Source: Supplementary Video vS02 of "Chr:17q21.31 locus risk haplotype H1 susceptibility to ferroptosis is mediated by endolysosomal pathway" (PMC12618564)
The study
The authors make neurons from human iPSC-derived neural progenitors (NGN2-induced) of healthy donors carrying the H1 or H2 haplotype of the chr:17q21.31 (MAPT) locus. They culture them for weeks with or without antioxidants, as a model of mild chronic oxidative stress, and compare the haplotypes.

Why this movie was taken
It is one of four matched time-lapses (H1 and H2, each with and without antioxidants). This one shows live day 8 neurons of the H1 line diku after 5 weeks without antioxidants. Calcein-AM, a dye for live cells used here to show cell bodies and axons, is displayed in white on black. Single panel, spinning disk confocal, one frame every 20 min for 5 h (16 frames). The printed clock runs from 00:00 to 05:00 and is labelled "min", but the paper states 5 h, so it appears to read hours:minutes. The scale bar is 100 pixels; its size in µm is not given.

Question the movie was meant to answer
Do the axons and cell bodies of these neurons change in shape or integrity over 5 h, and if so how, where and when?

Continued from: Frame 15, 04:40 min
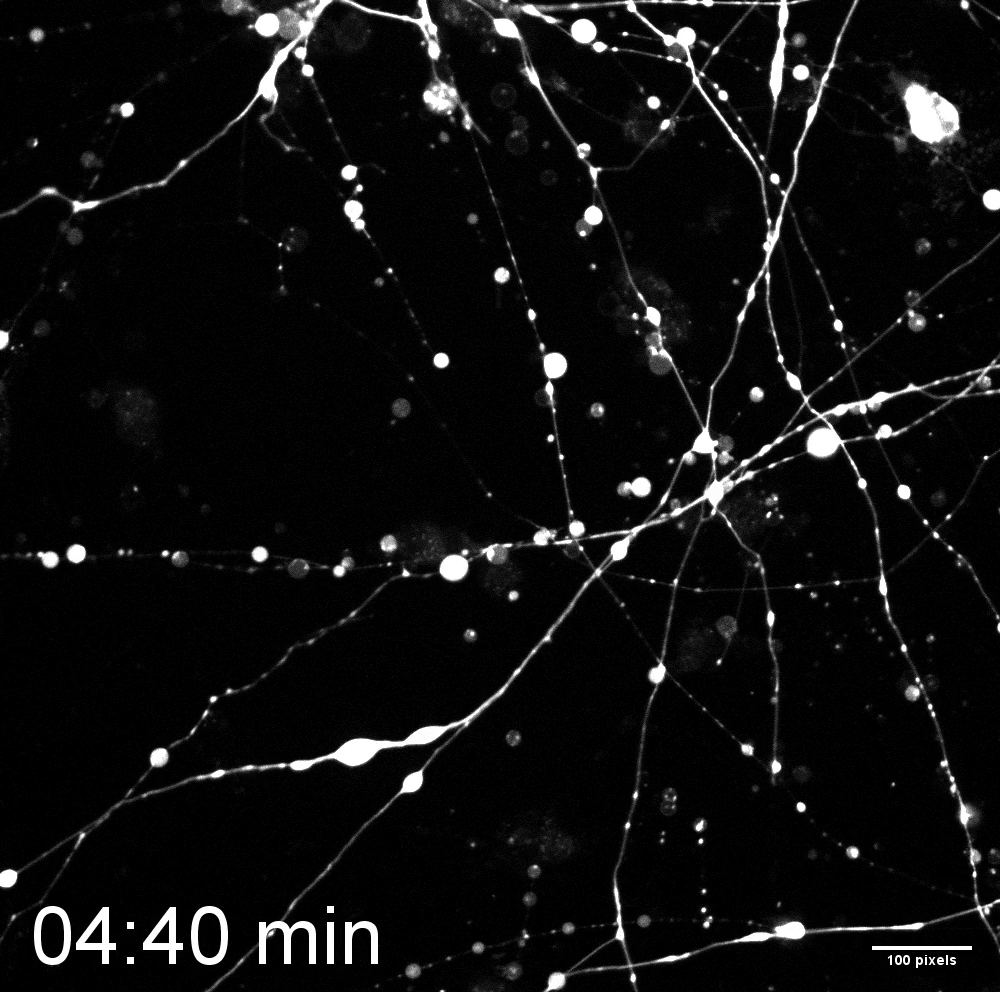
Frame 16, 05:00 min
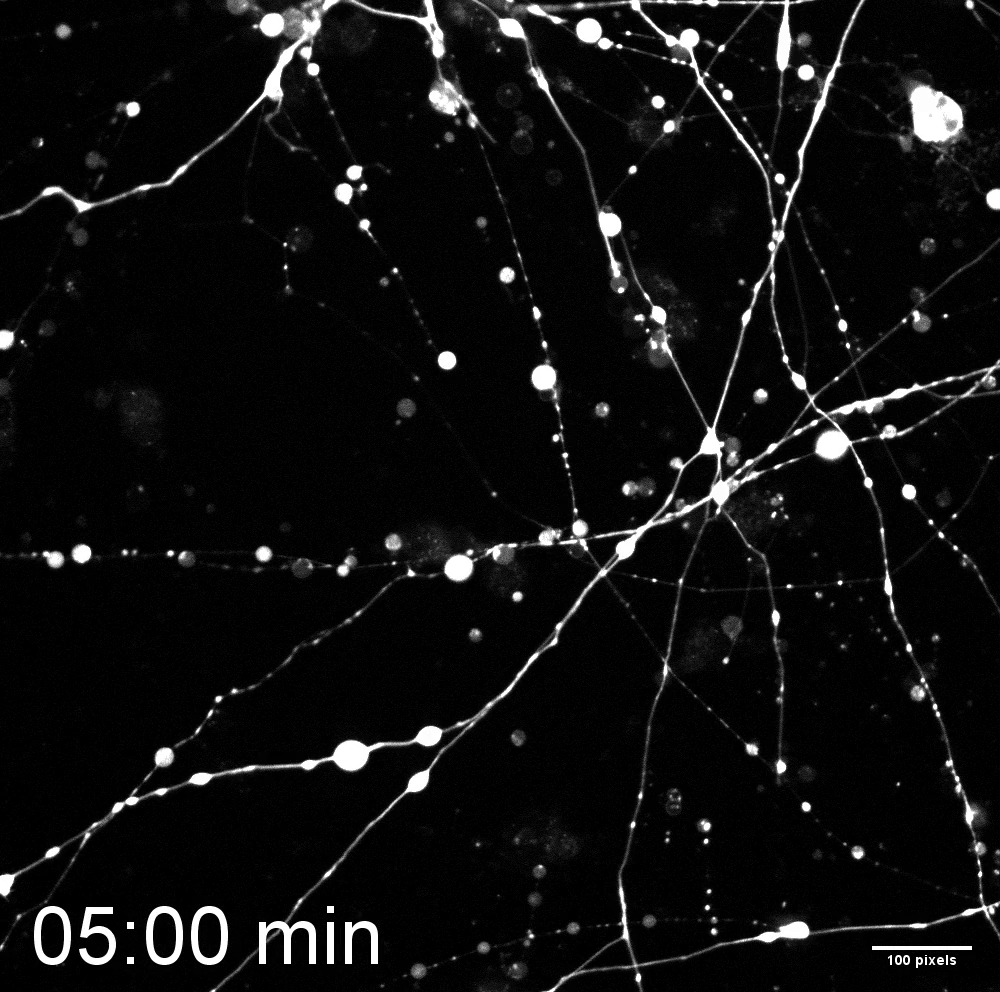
The lower-left axon, long one of the most intact, now beads while staying connected. Its large spindle rounds into a sphere, the neighbouring spindle rounds too, and smaller swellings appear farther along the shaft toward the lower left. Probably membrane tension is gathering cytoplasm into beads, though continuous links leave open whether this is reversible.

Tension also rearranges attachments. Above the bundle, a branch point slides down its axon and the side branch straightens; a bright short spur beside it now ends at a leaked bead, perhaps a torn strand under tension. The kinked axon reaching the node also straightens.

Failure and redistribution continue side by side. A bright bead left of the node fades to a ghost, a clear leak, while a swelling on the axon below the bundle vanishes without a ghost from an unbroken shaft, probably by emptying into it.

The large cell body keeps its dark pockets and much, but no longer all, of its dye; its outline is about 30% smaller than at 00:00. Over 5 h many axons fail piecemeal while this soma is still not emptied, but most of those axons cannot be traced to it, so the order within one cell is not shown. This movie alone does not identify oxidation as the cause.

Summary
Axons depend on microtubule tracks, ATP supply and an intact membrane, and calcein shows only where cytoplasm stays enclosed. At 00:00 this culture already mixes smooth axons, swollen axons and rows of separated beads. By 00:40 the long descending axon on the right has thinned and beaded. By 01:20 linked strings are breaking up and single beads lose their dye. Beading converts the central bundle's left arm into a row of beads by 02:00; most keep their place to 05:00, but three dim by 03:20. By 03:20 more axons sever, and by 04:00 another drains to a faint thread largely without beading. The lower-left axon stays connected but forms round swellings by 05:00. Pooled cytoplasm under membrane tension, after loss of microtubule support, probably explains the beading, but neither was measured. The large cell body stays spherical until 03:00, becomes angular and about a quarter larger in outline by 03:20, then shrinks to about 70% of its starting outline, develops dark pockets and begins to lose dye.

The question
Yes, both change, and the movie answers the descriptive question clearly for axons and only partly for cell bodies. Axons bead, fragment, drain or leak piecemeal across the network. Beading reaches the central bundle between 01:20 and 02:00, 03:20 and 04:00 show severed and drained axons, and 05:00 shows beading in a previously intact axon. Some axons remain continuous throughout. The one clearly followed cell body changes from 03:00 without being emptied, so many axons fail while it still holds dye; most are not traceable to it. In two longer H1 movies without antioxidants (diku day 9, yemz day 8), many neurites likewise bead or vanish by about 7 h while many cell bodies stay bright, fading later.

The matched H1 movie with antioxidants and both H2 movies keep their axons largely continuous over 5 h, with only scattered swellings. If they were imaged alike, imaging stress alone is an unlikely cause. These are single fields, richer in cell bodies than this one, so they do not prove an effect of oxidation or haplotype or give rates. In other human iPSC-derived neurons, hydrogen peroxide fragments axons (PMC7221066).

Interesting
1. Single beads lose calcein within one 20 min interval while neighbours stay bright. Beads may become separately sealed compartments that rupture individually; in cut mouse sympathetic axons, spheroids do become permeable to small dextrans (PMC7508847). I am confident of the dye loss, less of the mechanism. A membrane-impermeant dye with calcium imaging and faster frames would test it.

2. Some axons appear to refill. The axon running from the top toward the node above the bundle is thin and beaded at 02:40 but brighter and smoother above its fork by 04:00, and the long axon at upper right looks less varicose at 05:00 than at 04:00. Early beading may be reversible while links stay open. My confidence is moderate, since focus, overlapping axons or frame-by-frame display scaling could contribute. Z-stacks, a membrane label and photobleaching of single swellings would test continuity.

3. The soma first flattens, then shrinks and develops dark pockets. These could be vacuoles or swollen organelles, and its loss of volume could follow axon loss or be independent. Confidence is low, from one cell whose signal is clipped for most of the movie. Organelle dyes, a caspase reporter and laser axotomy would distinguish these.

